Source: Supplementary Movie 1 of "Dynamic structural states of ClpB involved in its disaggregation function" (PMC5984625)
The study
The authors use high-speed atomic force microscopy (HS-AFM) to image purified Thermus thermophilus ClpB, an ATP-using AAA+ protein known to assemble into ring-shaped hexamers, and test how nucleotides and mutations affect its oligomers. No cells are filmed.

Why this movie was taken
It is the lowest-ATP movie in a series at different ATP concentrations (10 µM to 3 mM). The protein is ΔN-TClpB, which lacks the N-terminal domain and is treated as wild-type here. In the general protocol, samples are preincubated with 2 mM ATP at 55 °C for 1 min, placed on bare mica, washed, and imaged in buffer at 25 °C. There is no fluorescence: colour shows surface height, with brighter meaning taller. After a title card, there is one panel centred on one oligomer, with parts of other particles at the edges. Frames are 0.1 s apart, shown in real time, with a clock in seconds at top left; the last frame reads 39.4 s. No scale bar is visible in the frames supplied.

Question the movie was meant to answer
At 10 µM ATP, does the shape and height pattern of a single ClpB oligomer change over time, and if so, how and how often?

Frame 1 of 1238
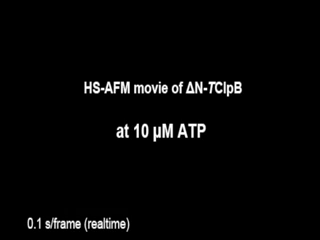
ClpB is a ring-shaped molecular motor that pulls proteins out of aggregates. From other work, each subunit carries two ATP-hydrolysing AAA+ domains stacked into two tiers and a coiled-coil middle domain that receives signals from the DnaK chaperone. Six subunits surround a central pore, and ATP binding and hydrolysis at their interfaces move pore loops that thread substrate through. ATP also helps hold the hexamer together, and cryo-EM of relatives often shows the subunits staggered in a spiral rather than a flat ring.

Here the N-terminal domain is removed, which should leave the AAA+ tiers and middle domain as the main structures the tip can feel. Because the signal is height, a subunit rising or sinking, or a ring opening, should be readable directly. At 10 µM, ATP is probably too scarce to keep every site filled, and 25 °C is cold for a thermophile's enzyme, so any nucleotide-driven rearrangements may be infrequent. Preassembly in 2 mM ATP means the oligomers start from a nucleotide-rich state before this low-ATP condition.

This frame is only the title card, confirming ΔN-TClpB, 10 µM ATP and 0.1 s per frame. No molecule is visible yet, so the oligomer's starting shape remains unknown.

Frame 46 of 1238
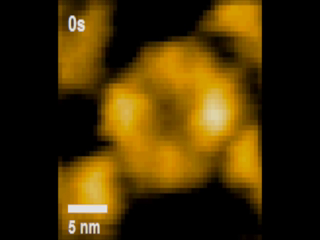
The ClpB oligomer begins as a closed or nearly closed ring around a central depression that is probably the mouth of the substrate pore. At clock 0 s it spans roughly 19 nm by the 5 nm bar, somewhat enlarged by the tip, which fits a hexamer, though six separate subunits cannot be counted.

The ring is not sixfold symmetric. Two high regions, one taller than the other, face each other across the pore, joined by lower arcs. The rim dips beside both peaks, and each dip lies on the clockwise side of its peak, so the ring looks roughly twofold. A simple tilt on mica should give one high and one low side, and a single-turn spiral one ramp with a step, so neither alone readily explains two opposed peaks. In HS-AFM images of this protein, other work describes a half-spiral class resembling a dimer of trimers, with seams at opposite sides of the ring (PMC8376356), and this frame resembles it. Subunits in different nucleotide states, with some sites emptied at 10 µM ATP, could create such seams, but this is a guess, and one frame cannot exclude scan noise or contact with the crowded neighbours. Whether the peaks stay put or move is the next test.

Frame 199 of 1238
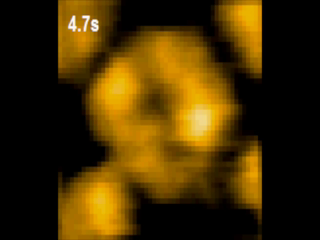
For 4 s the ClpB ring holds one architecture: closed or nearly closed, with two opposed high regions that vary in height but do not travel around the rim. This persistence makes random scan noise an unlikely cause of the asymmetry and argues against a height wave continuously circling the ring at this sampling.

Between 4.0 and 4.1 s, within one frame, both peaks and the dips beside them shift clockwise together by about 20–30°, and the pore becomes a slit running toward the dip beside the lesser peak. The ring keeps this form until 4.6 s. Because peaks and dips move as a set, the oligomer probably turned bodily on the mica, with some strain opening the pore along one seam; sideways scan drift should not rotate peaks that lie nearly along the scan line.

At 4.7 s the ring lengthens to about 22 nm as the lower arc bulges outward, and the dip between that arc and the taller peak is deep. One subunit interface may be loosening there, which empty nucleotide sites at 10 µM ATP could favour. Whether ATP hydrolysis, nucleotide loss, thermal motion or tip force triggered either step is unresolved, and the height map cannot show whether the ring is truly broken.

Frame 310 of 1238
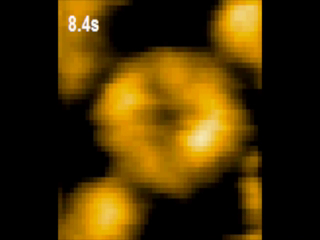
The ClpB oligomer regains its compact ring and then holds it, so the bulge at 4.7 s was brief and reversible rather than the start of disassembly. The arc has already drawn in by 4.8 s, one frame later, and the ring stays about 18–20 nm across to 8.4 s. If an interface loosened, it re-formed within about 0.1 s without visible subunit loss, which makes thermal flexing or a passing tip disturbance plausible.

The turn that began at 4.1 s does not reverse. The two peaks and their dips settle about 15–20° clockwise of where they stood in the first 4 s and stay there, so the whole ring probably shifted to a new resting orientation on the mica while keeping its internal arrangement.

The two opposed peaks persist, with the same one usually taller. It sinks almost level with the rest for a single frame at 6.7 s and is tall again at 6.8 s, and the ring skews briefly at 6.3 s. From about 7.2 s the taller peak at times stretches along the rim, perhaps as an adjacent subunit rises, but the change is close to frame-to-frame flicker. Scarce ATP probably leaves the ring mostly resting in one asymmetric state.

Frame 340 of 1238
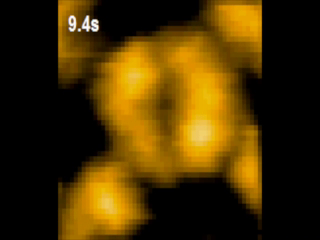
The ClpB ring stays in its asymmetric resting arrangement for most of this second, then begins to skew in the last 0.2 s. The same two opposed peaks persist, and the taller one, stretched along the rim at 8.4 s, is compact again by 8.7 s. That weakens my suggestion that an adjacent subunit was rising.

At 9.3–9.4 s both peaks and their dips sit about 15° farther clockwise than in the preceding frames, and the pore has narrowed into a slit pointing toward the dip beside the lesser peak. This repeats the slit form of 4.1–4.6 s, so the same seam is probably flexing again, perhaps because nearby sites lack ATP. The neighbours shift too, so drift during the scan could produce part of the shear. Only persistence would make this a lasting change.

Lower knobs now show between the peaks, probably individual subunits, but six cannot be counted securely.

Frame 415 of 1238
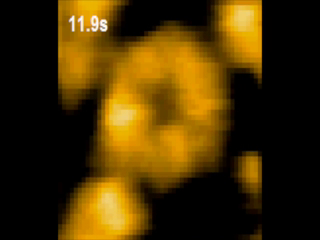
The ClpB ring switches to a different height arrangement without opening. Its two-peak state holds, apart from brief distortions at 9.5 and 9.9 s, until 11.8 s, with the peak axis mostly back near its earlier angle, so the skew at 9.4 s was a passing flex.

At 11.9 s, one frame later, the formerly taller region has sunk nearly level with the low arcs. A single strong peak remains, about 40° along the rim from the former shorter peak, toward the lower arc, and the ring has narrowed to about 16 nm across that axis while lengthening the other way. The pore remains encircled. Turning the whole ring would carry both peaks along, but only one strong peak remains, so subunits probably rose and sank relative to one another.

The change took at most 0.1 s after nearly 12 s in largely one arrangement, which suits a rare, cooperative switch, perhaps triggered by ATP binding, hydrolysis or release. Tip force or jostling by the flickering neighbour remains possible. Persistence beyond this frame would establish a new state.

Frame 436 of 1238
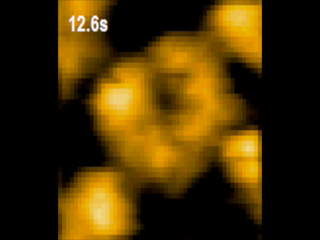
The ClpB ring's new arrangement lasts less than a second. The single peak left by the switch sinks, so that by 12.1–12.4 s the subunits stand at more nearly equal heights in a narrower, longer ring, with about five or six knobs around the pore. That side is tall again at 12.5 s. At 12.6 s the peak sits back at the site of the original shorter peak, with its dip restored on the clockwise side and the ring again about 19 nm wide, while the opposite side is still low.

One half of the original two-peak pattern has therefore returned, which favours a reversible excursion over lasting loosening. ATP turnover or nucleotide loss could start such a change, though fluctuations this rapid may be mainly thermal. At 12.2 and 12.5 s the peak is cut off along a scan line, so the subunit or whole particle moved during imaging, and some of the change in outline may be that motion. Whether the opposite peak rises again is the next test.

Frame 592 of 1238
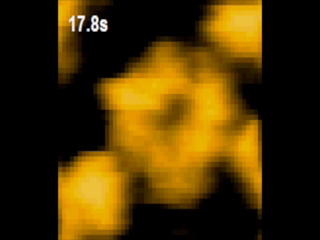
The ClpB ring returns to its two-peak architecture and keeps losing and regaining one side of it. Both peaks are back by 12.9 s at their earlier sites, so the 11.9 s switch lasted about a second. The dominant peak then sinks at 13.5–14.1 s, stands tall from 14.2 s, drops out at 15.6–15.7 s, returns, and sinks again at 16.6–17.1 s. The opposite peak stays high almost throughout, so one half-ring is switching while the other holds, perhaps as scarce ATP binds or nucleotide leaves at one seam.

Twice the ring looks briefly open. At 15.8 s the dominant half swings outward and its seam falls to about a third of the typical rim height, and at 17 s the same flank is cut by a gap of similar depth. Each closes by the next frame. The gap at 17 s follows scan lines, so tip force or motion may have made it; the one at 15.8 s looks more like a displaced half-ring.

A weaker two-peak form shows at 17.2–17.6 s. Then at 17.7–17.8 s the heights even out in a skewed ring with a slit-like pore and projecting corners, without visible subunit loss. Ragged scan lines mean the latest shape is not yet a distinct state.

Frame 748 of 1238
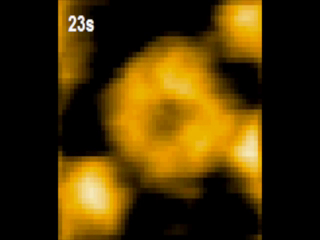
The ClpB ring settles into a rounder form with its subunits at more nearly equal heights, so the skewed corners at 17.8 s were transient. From 18.7 to 22.1 s one side is usually somewhat taller, but the strong two-peak pattern does not return. By 22.1 s about five knobs stand out around the pore, with a broader arc that could hold the sixth subunit of a hexamer. The whole ring looks lower at 18.7–19.5 s and then recovers; some neighbours dim too, so part of that is probably a shift in height baseline.

At 23 s the highest point has moved to the adjacent knob while the previous one has sunk, and the pore barely moves. Neighbouring subunits therefore probably exchanged height, perhaps as nucleotide bound or left one interface. One step in one frame does not show a wave travelling around the ring, and tip noise could contribute. ClpB evidently keeps its ring for seconds in this flatter arrangement, even at 10 µM ATP.

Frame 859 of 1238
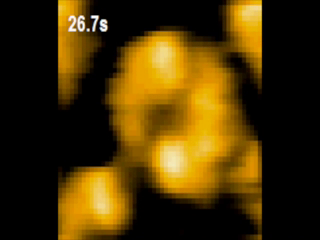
The ClpB ring keeps its flatter form until 26 s, then becomes strongly asymmetric within about 0.6 s. Subunit heights stay nearly even through 25.5 s, so the exchange I described at 23 s was probably flicker. At 26.1–26.4 s one flank is a continuous higher ridge. A tall peak appears at one end of the ring at 26.5 s, and a second faces it across a still-encircled pore by 26.7 s, so the two halves lift one after the other.

Each half of the ring climbs to one peak, and the rim drops abruptly on the clockwise side of each. Two staggered half-spirals, perhaps three subunits each, would explain this better than one spiral. The original two-peak state had the same form and handedness, and a two-seam, dimer-of-trimers ring is also known from cryo-EM of the AAA+ protein RavA (PMC6987120).

The peaks are not where they were, however. Both peaks and both drops now sit about 45–65° clockwise of their places before the flat interval, close to one subunit position. Either the seams moved to neighbouring interfaces while the ring was flat, or the whole ring turned on the mica; sixfold similarity of the subunits makes these hard to tell apart. The drops are probably strained interfaces, which unfilled nucleotide sites could favour. ClpB therefore seems able to move between flat and staggered rings without falling apart, and one frame cannot establish this state's lifetime.

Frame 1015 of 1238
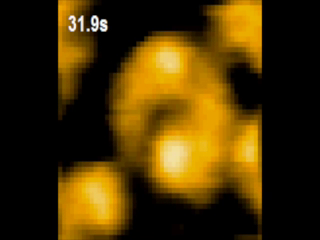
The ClpB ring keeps its staggered form for most of the next 5 s, so the shape at 26.7 s was a real, recurring state and not drag. Through to 31.9 s each half-ring climbs to one peak and the rim drops beyond it, with the peaks and drops staying within about 20° of the same sites. That strengthens the two-half-spiral reading and shows no further step around the ring.

From 27.3 to 27.6 s one peak sinks and the dip beside it fills in, while the opposite peak and its drop remain. The ring becomes almost triangular at 27.4–27.5 s, one corner reaching toward a neighbour, and the second peak is back by 27.7 s. Lasting about 0.4 s over four frames, this is unlikely to be tip noise alone, so the two halves can probably flatten independently, perhaps because one interface tightens as nucleotide binds there, though contact with the neighbour could also pull on it.

At 31 s the ring skews and its pore becomes a slit, but a sharp cut along one scan line points to motion during imaging, and the shape recovers by 31.1 s. Scarce ATP thus seems compatible with long staggered dwells, without visible subunit loss.

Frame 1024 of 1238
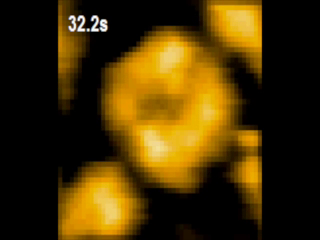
The ClpB ring keeps its two staggered halves, but within a single 0.1 s frame it becomes rounder and both drops become shallower. Just before, the half leading to the taller peak stands out as a continuous ridge, with clear drops at both ends. At 32.2 s the low arc beside that peak rises and the drop there loses about half its depth, while the drop beyond the other peak also shrinks. Both peaks remain about as tall as before, so this is a partial relaxation and not a return to the flat form seen around 18–26 s. About five knobs now surround a wider, shallower pore.

Both weak sites change together, unlike at 27.3–27.6 s, which suggests the two interfaces can be coupled: as one tightens, strain across the ring may ease at the other. ATP binding at an emptied site could trigger this, but no nucleotide is visible. The lower peak also shifts about 20° along the rim. Neighbours move and change shape too, so drift or tip force may contribute, and only persistence would confirm a switch.

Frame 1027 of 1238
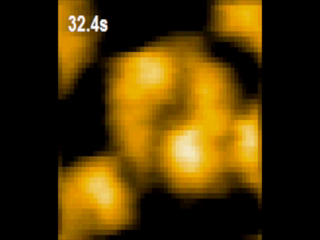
The ClpB ring deepens both its drops again within 0.2 s, so the partial relaxation at 32.2 s was a brief excursion, not a switch. At 32.4 s each half-ring climbs to one of two opposed peaks, and the rim drops sharply beside both. The line between the peaks has turned by about 30°, and the pore has narrowed into a slit running toward both drops. That sets off two curved halves, but they stay joined: the floors of the drops remain near two-thirds of the typical rim height, as in the usual staggered form.

Both weak sites deepen together, as they became shallower together, which supports coupling across the ring: loosening at one interface probably shifts strain to the other. Such a quick reversal may be thermal wobble within a staggered state, and it does not require an ATP cycle. A neighbour now stands taller and touches the flank near the higher peak, so contact or tip drag could explain some of the skew. No subunit is visibly lost.

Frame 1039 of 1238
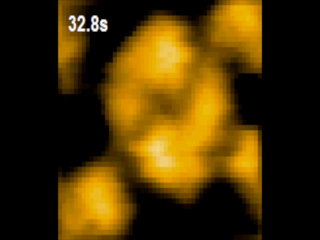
The ClpB ring keeps its two staggered halves but changes how they sit against each other. Through 32.6 s the skewed form holds, with a slit-like pore between two curved halves. By 32.7 s, within one 0.1 s frame, the line joining the peaks has swung back by roughly 30° and the ring has lengthened. By 32.8 s the pore is a rounded, enclosed hollow. Each half still climbs to its peak, but the taller peak now lies closer to the low arc across its weak interface, narrowing that gap, while a drop remains beside the other peak.

The halves probably slide or hinge as fairly stiff units at these two interfaces, so the slit form of 32.4–32.6 s was reversible flexing rather than the start of splitting. Thermal motion could suffice, without an ATP step. The neighbours below also shift along the stretch, so part of the lengthening may be drift or scan distortion; no subunit is visibly lost.

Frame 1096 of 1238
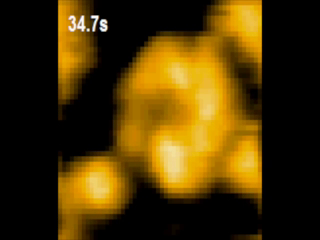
The ClpB ring rests in its staggered state for about another 1.3 s, then its two halves rearrange one after the other. From 32.8 to 34.1 s both peaks and their drops stay in place, so the flexing near 32.4 s had settled. From 34.2 to 34.5 s one peak sinks into a low arc, while the opposite peak and its drop persist and the flank next to the sunken arc becomes the lowest part of the rim. This resembles the 27.3–27.6 s loss, at the same half and for the same 0.4 s, and strengthens the idea that each half can flatten independently.

The sunken peak is tall again by 34.6 s, when a narrow cut runs from the pore through the low flank. It follows a single scan line, so it may be motion during imaging rather than an opening. At 34.7 s the opposite peak is lower and the arc between the two has risen, largely closing the other drop. The subunits now form nearly one continuous high crescent around the pore, with a low opposite flank and one abrupt drop beside the tallest peak. That resembles a single spiral more than two halves, perhaps because one interface tightened as nucleotide bound. One frame cannot establish this as a state.

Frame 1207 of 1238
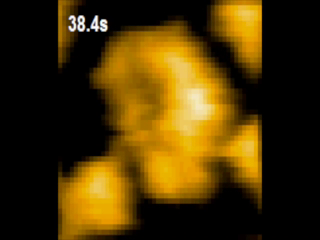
The ClpB ring keeps its one-sided crescent for about 3.6 s, so the shape at 34.7 s was a real arrangement. From 35.3 to 38.2 s one high site stays where it was in the staggered state, but the other now lies about 65–70° farther clockwise along the rim than its former place. The two high sites are only about 120° apart instead of facing each other, and a broad low flank fills the rest of the rim, with one abrupt drop beside the taller site. One of the two earlier drops has closed. That fits a single spiral with one seam better than two half-spirals, perhaps because one interface tightened as nucleotide bound. A tilt on the mica could also raise one side, though less readily the abrupt drop. The arc joining the high sites is sometimes dipped and sometimes filled, so subunits there rise and settle within the state.

At 38.4 s, in one frame, the tall end beside the drop sinks into a broad lobe set off by a shallow groove, the other high site becomes the tallest, and the ring elongates around a slit-like pore. Height has probably been redistributed between subunits on either side of a loosened interface. The low flank juts out along ragged scan lines, so motion or tip force may exaggerate this shape. The lobe remains attached, so subunit loss is not evident.

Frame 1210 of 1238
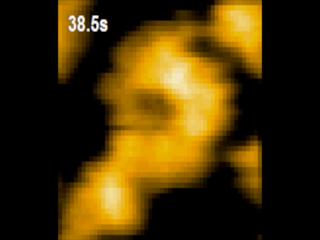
The ClpB ring draws its protruding lobe back in within a single 0.1 s frame, so the elongated shape at 38.4 s was a brief excursion. The lobe now forms a lower arc with two knobs, joined to the tall flank without the groove, and the slit-like pore is a shorter, rounder hollow. The ring's far edge retracts while the neighbour beside it shifts the other way, so uniform drift alone does not explain the compaction.

The tall flank remains a crescent of perhaps two or three subunits, but its highest point has moved back along the rim, away from the former lobe. The opposite flank stays low. An interface probably flexed and closed again, which thermal motion could manage; this weakens my earlier appeal to nucleotide release. A neighbour now touches the lower arc, and the step between that arc and the low flank follows a scan line, so contact or motion during imaging may shape that side. No subunit is visibly lost.

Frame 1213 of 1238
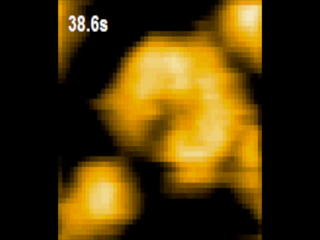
The ClpB ring opens, or very nearly opens, at one interface within 0.1 s. A groove now runs from the pore to the outer edge, between the formerly low flank and the lower arc, leaving the subunits in a C-shape. The groove floor still stands above the mica, so a low connection may remain, or the tip may be too broad to reach the bottom.

The low flank has risen and its top now rivals the opposite crescent, while that crescent extends along the rim to a tall end beside the gap. The flank's end across the gap is lower, so the interface probably loosened as subunits shifted vertically, perhaps because its nucleotide site is empty. The step I put down partly to scanning at 38.5 s lies near this gap, so it may have been early loosening.

The neighbour that touched the lower arc has separated while another now meets the crescent, and the tall end is cut along a scan line. Tip force or jostling could therefore have contributed. Both sides remain joined around the far rim, with no clear subunit loss.

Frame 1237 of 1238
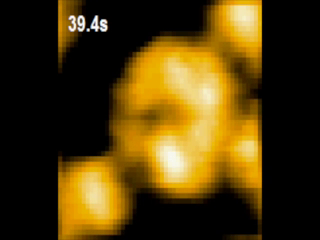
The ClpB ring recloses after its brief opening and ends in a staggered, lopsided form. The groove is shallower by 38.7 s, and at 38.9 s the rim encloses a rounded pore, so the C-shape was a reversible excursion of 0.1–0.3 s, not the start of subunit loss. Two peaks stand out at 39 s. By 39.4 s the tall flank forms a crescent ending in the highest peak, beside an abrupt drop to the low flank, much as before the disturbance. A shallow dip crosses that flank about one subunit from the earlier gap, but it follows a scan line, so a second loosened interface is only a guess.

Over 39 s, this oligomer dwells for seconds in four successive arrangements: two opposed peaks to 17.6 s, a flat ring to about 26 s, two opposed peaks at new sites to 34.1 s, then a one-sided crescent. Many subsecond lapses interrupt them. Scarce ATP probably leaves strained interfaces that seldom switch durably, with thermal motion or tip force driving the rapid flexing. No height wave steadily circles the ring, but high sites twice reappear roughly one subunit position farther clockwise. One molecule cannot show whether that direction is a rule, and a turn of the whole ring remains possible for the first move.

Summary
ClpB is an ATP-driven ring motor that, from other work, unfolds aggregated proteins by threading them through its central pore. Here its subunits shift in height around a pore that stays enclosed except in single-frame openings, and the assembly stays together. To 17.6 s the oligomer mostly holds two opposed peaks, each with a drop on its clockwise side. The whole pattern turns about 20° at 4.1 s and stays turned. One or both peaks are lost for 0.2–0.8 s at 11.9, 13.5, 15.6 and 16.6 s. From about 17.7 to 26 s the ring is rounder and flatter.

By 26.7 s two peaks return, but peaks and drops sit about 45–65° clockwise of their former places. This staggered form lasts to 34.1 s, with one peak lost at 27.3–27.6 s. After one peak lapses at 34.2–34.5 s, a one-sided crescent forms and lasts to 38.3 s. One interface nearly opens at 38.6 s, recloses by 38.9 s, and a crescent remains at 39.4 s.

ATP sites are probably often without ATP. For the isolated second ATPase domain of *T. thermophilus* ClpB the dissociation constant is about 97 µM for ATP but 0.5 µM for ADP (PMC3940203), so some sites could hold ADP rather than stand empty. Nucleotide is not visible here, and thermal motion or tip force could drive the fast flexing.

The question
Largely answered for this molecule. It changes between two-peak (0 and 26.7 s; frames 46 and 859), flat (22.1 s, before frame 748) and crescent arrangements (34.7 and 39.4 s; frames 1096 and 1237). Only three changes last more than 2 s (near 17.7, 26.5 and 34.7 s), about one per 13 s, with dwells of roughly 17, 8, 7 and at least 3.6 s. At least six lapses of 0.2–0.8 s interrupt them. The rim falls to about a third of its usual height for one frame at 15.8, 17, 34.6 and 38.6 s; those at 17 and 34.6 s follow scan lines and may be artefacts. No height wave steadily circles the ring, though high sites relocate by about one subunit position between dwells. One molecule, drift and neighbour contact prevent a reliable rate, and this movie alone cannot show ATP dependence. Among the paper's other movies, the 100 µM ring keeps two peaks almost unchanged after the first few seconds, while the rings labelled 1 and 2 mM are flatter for much of the time and open down to the mica, at 1 mM for over a second. Each shows one molecule too.

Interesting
1. The two-peak ring looks like two half-spirals with two seams, matching the half-spiral, dimer-of-trimers class described for HS-AFM images of this protein (PMC8376356) and the two-seam ring of RavA (PMC6987120). Confidence is fairly high for the twofold shape and moderate for trimers, since six subunits cannot be counted securely. Simulated AFM images, class averaging and cryo-EM at low ATP could test it.

2. Between dwells the high sites move about one subunit position, both times clockwise: both peaks and drops across the flat interval, then one peak as the crescent forms. Seams may therefore pass to neighbouring interfaces, with the flat ring as an intermediate. I am confident of the moves but not of the cause, since the whole ring could have turned. One tagged subunit per ring would separate the two, and many molecules would show whether direction is biased.

3. The ring breathes at its seams, and one half can lose its peak for about 0.4 s while the other holds. The openings here are shallow and last about 0.1–0.3 s, unlike the full openings at higher ATP, so ATP may promote opening rather than prevent it. Confidence is low, as tip force or contact could cause some events. Gap frequency in many molecules across ATP and tip force, and FRET between labelled subunits, could test it.

